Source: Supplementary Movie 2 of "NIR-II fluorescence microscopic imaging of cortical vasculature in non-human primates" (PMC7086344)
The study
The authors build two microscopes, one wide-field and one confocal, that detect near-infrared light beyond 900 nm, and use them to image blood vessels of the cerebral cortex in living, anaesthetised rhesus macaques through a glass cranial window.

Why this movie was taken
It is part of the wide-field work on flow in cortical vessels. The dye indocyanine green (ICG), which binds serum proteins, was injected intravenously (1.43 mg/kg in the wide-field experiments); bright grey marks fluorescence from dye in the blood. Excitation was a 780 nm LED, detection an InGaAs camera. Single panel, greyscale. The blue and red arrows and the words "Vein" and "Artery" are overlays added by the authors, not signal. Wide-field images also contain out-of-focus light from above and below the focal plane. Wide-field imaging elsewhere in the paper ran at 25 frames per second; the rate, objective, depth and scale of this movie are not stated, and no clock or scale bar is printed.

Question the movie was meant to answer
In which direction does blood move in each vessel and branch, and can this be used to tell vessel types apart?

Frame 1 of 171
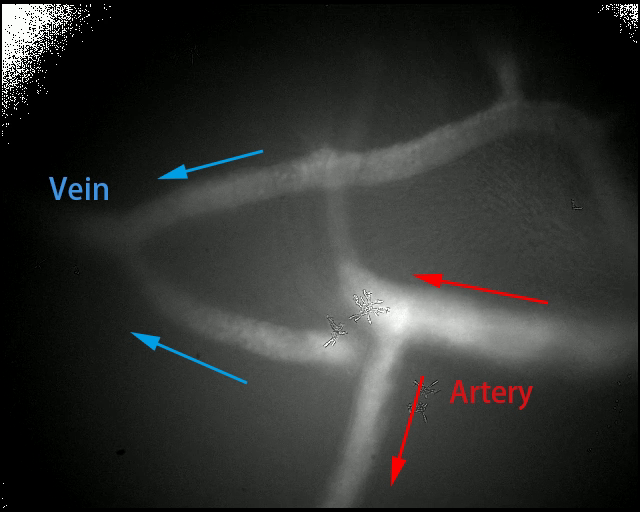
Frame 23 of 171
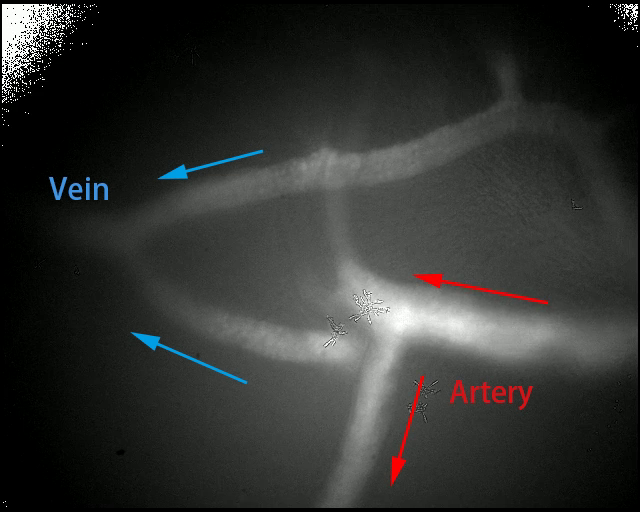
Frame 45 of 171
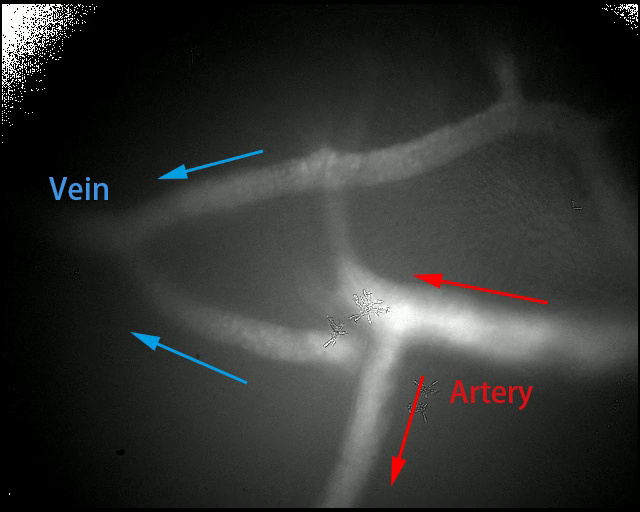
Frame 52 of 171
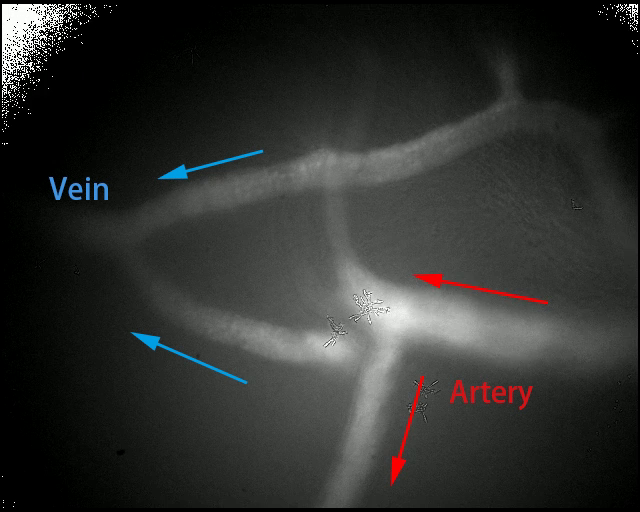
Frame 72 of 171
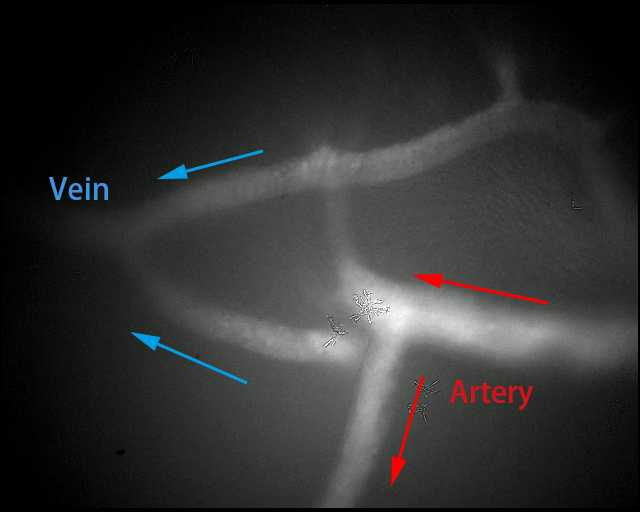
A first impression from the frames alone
The arterial pulse appears as a change in dye light, with no visible widening of the vessel. Seen: the trunk core brightens by about a quarter with a quick rise and slow fall 18 times. The outer lumen keeps its width, the bright core narrows slightly at crests, and total light above background rises by about a third. The veins hardly follow. Known: ICG bound to plasma protein clears far too slowly to cause this, and pulsatile widening of cortical surface arteries is small. Blur alone should spread light rather than add it. Inference: something inside the lumen changes with each beat. Candidates are cell-rich versus plasma-rich blood, red cell aggregation or orientation altering how much 780 nm light enters and how much emission escapes, or a small axial widening hidden from above. If the cause is rheological, ordinary ICG wide-field imaging would report the state of red cells beat by beat in a living primate.

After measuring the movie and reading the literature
Brighter band sweeps down artery each heartbeat
In one macaque brain artery, in one movie, a band of brighter dye light moves down the vessel at about 2 mm/s with every measurable heartbeat while the vessel's outline keeps its width; what makes it brighter was not tested.

What could not be tested comes first: there is no independent blood speed in the trunk, because visible texture there looks nearly static, and no cell label, pressure trace or linear raw data. The cause of the brightening is therefore untested. Everything below concerns one artery in one movie.

The first reader's observation holds. Eighteen crests are present; light above local background rises 1.2-1.5 times, and the half-maximum width shrinks at five of five positions. The outer edge stays within about a pixel at four of five; the fifth is crossed by the authors' overlays. The measure would have caught a 3% widening, and lateral widening would put about a third of its added light in the central 30 pixels, against 68-79% observed. Sizes are display values, given an unknown gamma, a toggling wrap-around fault and clipping near the fork.

The reader missed that the brightening travels. It appears at the right and reaches each successive point later in 17 of 17 measurable beats, then continues along the arterial branch with median delays of 1.64, 2.04 and 2.81 frames. Two tissue sites show no consistent delay (9 of 14 positive each). Median front speed is 2.3 mm/s if the movie ran at 25 frames per second. Simulated clipping accounts for at most 0.1 frame.

A pressure wave would cross this distance in well under a millisecond (established knowledge). Hidden dilation and in-place optical change, two of the reader's candidates, are thus disfavoured, and carriage of brighter blood by flow is the best account, at about 65% (inference). Three results count against it. The swing fades to 2-3% in the branch. The front is tilted: the lower edge lags in 17 of 17 beats, but the upper edge slightly leads, positive in only 2 of 17. And texture in trunk and branch does not move at the front's speed.

The travelling pulse is not repeated in the other movies (0 of 3). The third holds a relative: steady bright and dark regions share one vessel, with a border swinging every 12.5 frames. The authors report and plot that border as a pulse meter, with no cause in the passages read. They use the present field only for flow direction. Pulsing infrared reflectance linked to red-cell orientation and aggregation is known from a model artery, and central beat-wise aggregation has been simulated. What is left as new is the ordered, mm/s brightness front in this artery: a new case of a known kind.

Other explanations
1. Axial dilation hidden from above, about 5%: fits extra light at fixed width, but not an ordered mm/s delay (17/17).
2. Red-cell orientation or aggregation changing in place with shear, about 12%: known to alter reflected infrared light in a model artery, but flow should change nearly together along so short a segment. Slow aggregate kinetics varying along the vessel are not excluded.
3. Focus or tissue motion, about 8%: sub-pixel shifts (0.05-0.7 px) and 2.6% sharpness change correlate moderately with the beat; too small, and hard to reconcile with ordered delays through the branch. The tilted front leaves some room for it.
4. Flow-dependent ICG bleaching, about 5%: should make the swing grow downstream; it falls from 1.55 to 1.33.
5. Display scaling or clipping alone, under 5%: nearby tissue varies about 1%; clipping lag at most 0.1 frame.
Remaining about 65% is the carried-blood account. Within it, three untested causes: different plasma/red-cell content, red-cell aggregates formed upstream and carried, or streams unequally loaded with dye. The steady mean over 171 frames argues against a first-pass bolus for the last.

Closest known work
Nearest: PMC7086344 (opened, source): same preparation and a beat-locked bright/dark border in another vessel. Left as new: in MOV S2's artery the brightness pulse travels in order at about 2 mm/s, with central light gain and fixed outer width.
PMC10136360 (opened in passages): reflected infrared light from flowing blood depends on red-cell orientation and aggregation, and cites pulsation in rigid conduits. Same: pulse without volume change. Differs: reflectance, porcine blood, large model artery, no travelling band in the passages read.
PMC8113559 (opened in passages): simulated beat-wise central red-cell aggregates, linked to the ultrasound 'bright collapsing ring'. Different contrast.
PMC7571285 (opened in passages): uneven red-cell partition at bifurcations in microchannels; a possible source of unequal streams; not ICG.
PMC10708758 (search result only, not opened): red-cell deformation as origin of the PPG signal.

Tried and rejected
As causes: display toggling, clipping for the lag, frame skipping for the trunk lag (five windows), lateral widening (synthetic control), motion/focus.
Dropped from my earlier draft: 'core first' travel, because the upper edge leads slightly.
Inconclusive: trunk velocity from texture, dropped-frame detection, flow direction either side of the S3 border.
Searches 18-21, 25, 26, 29-31 found no ICG paper with a beat-wise travelling brightness pulse; they cover only open PMC titles and abstracts.

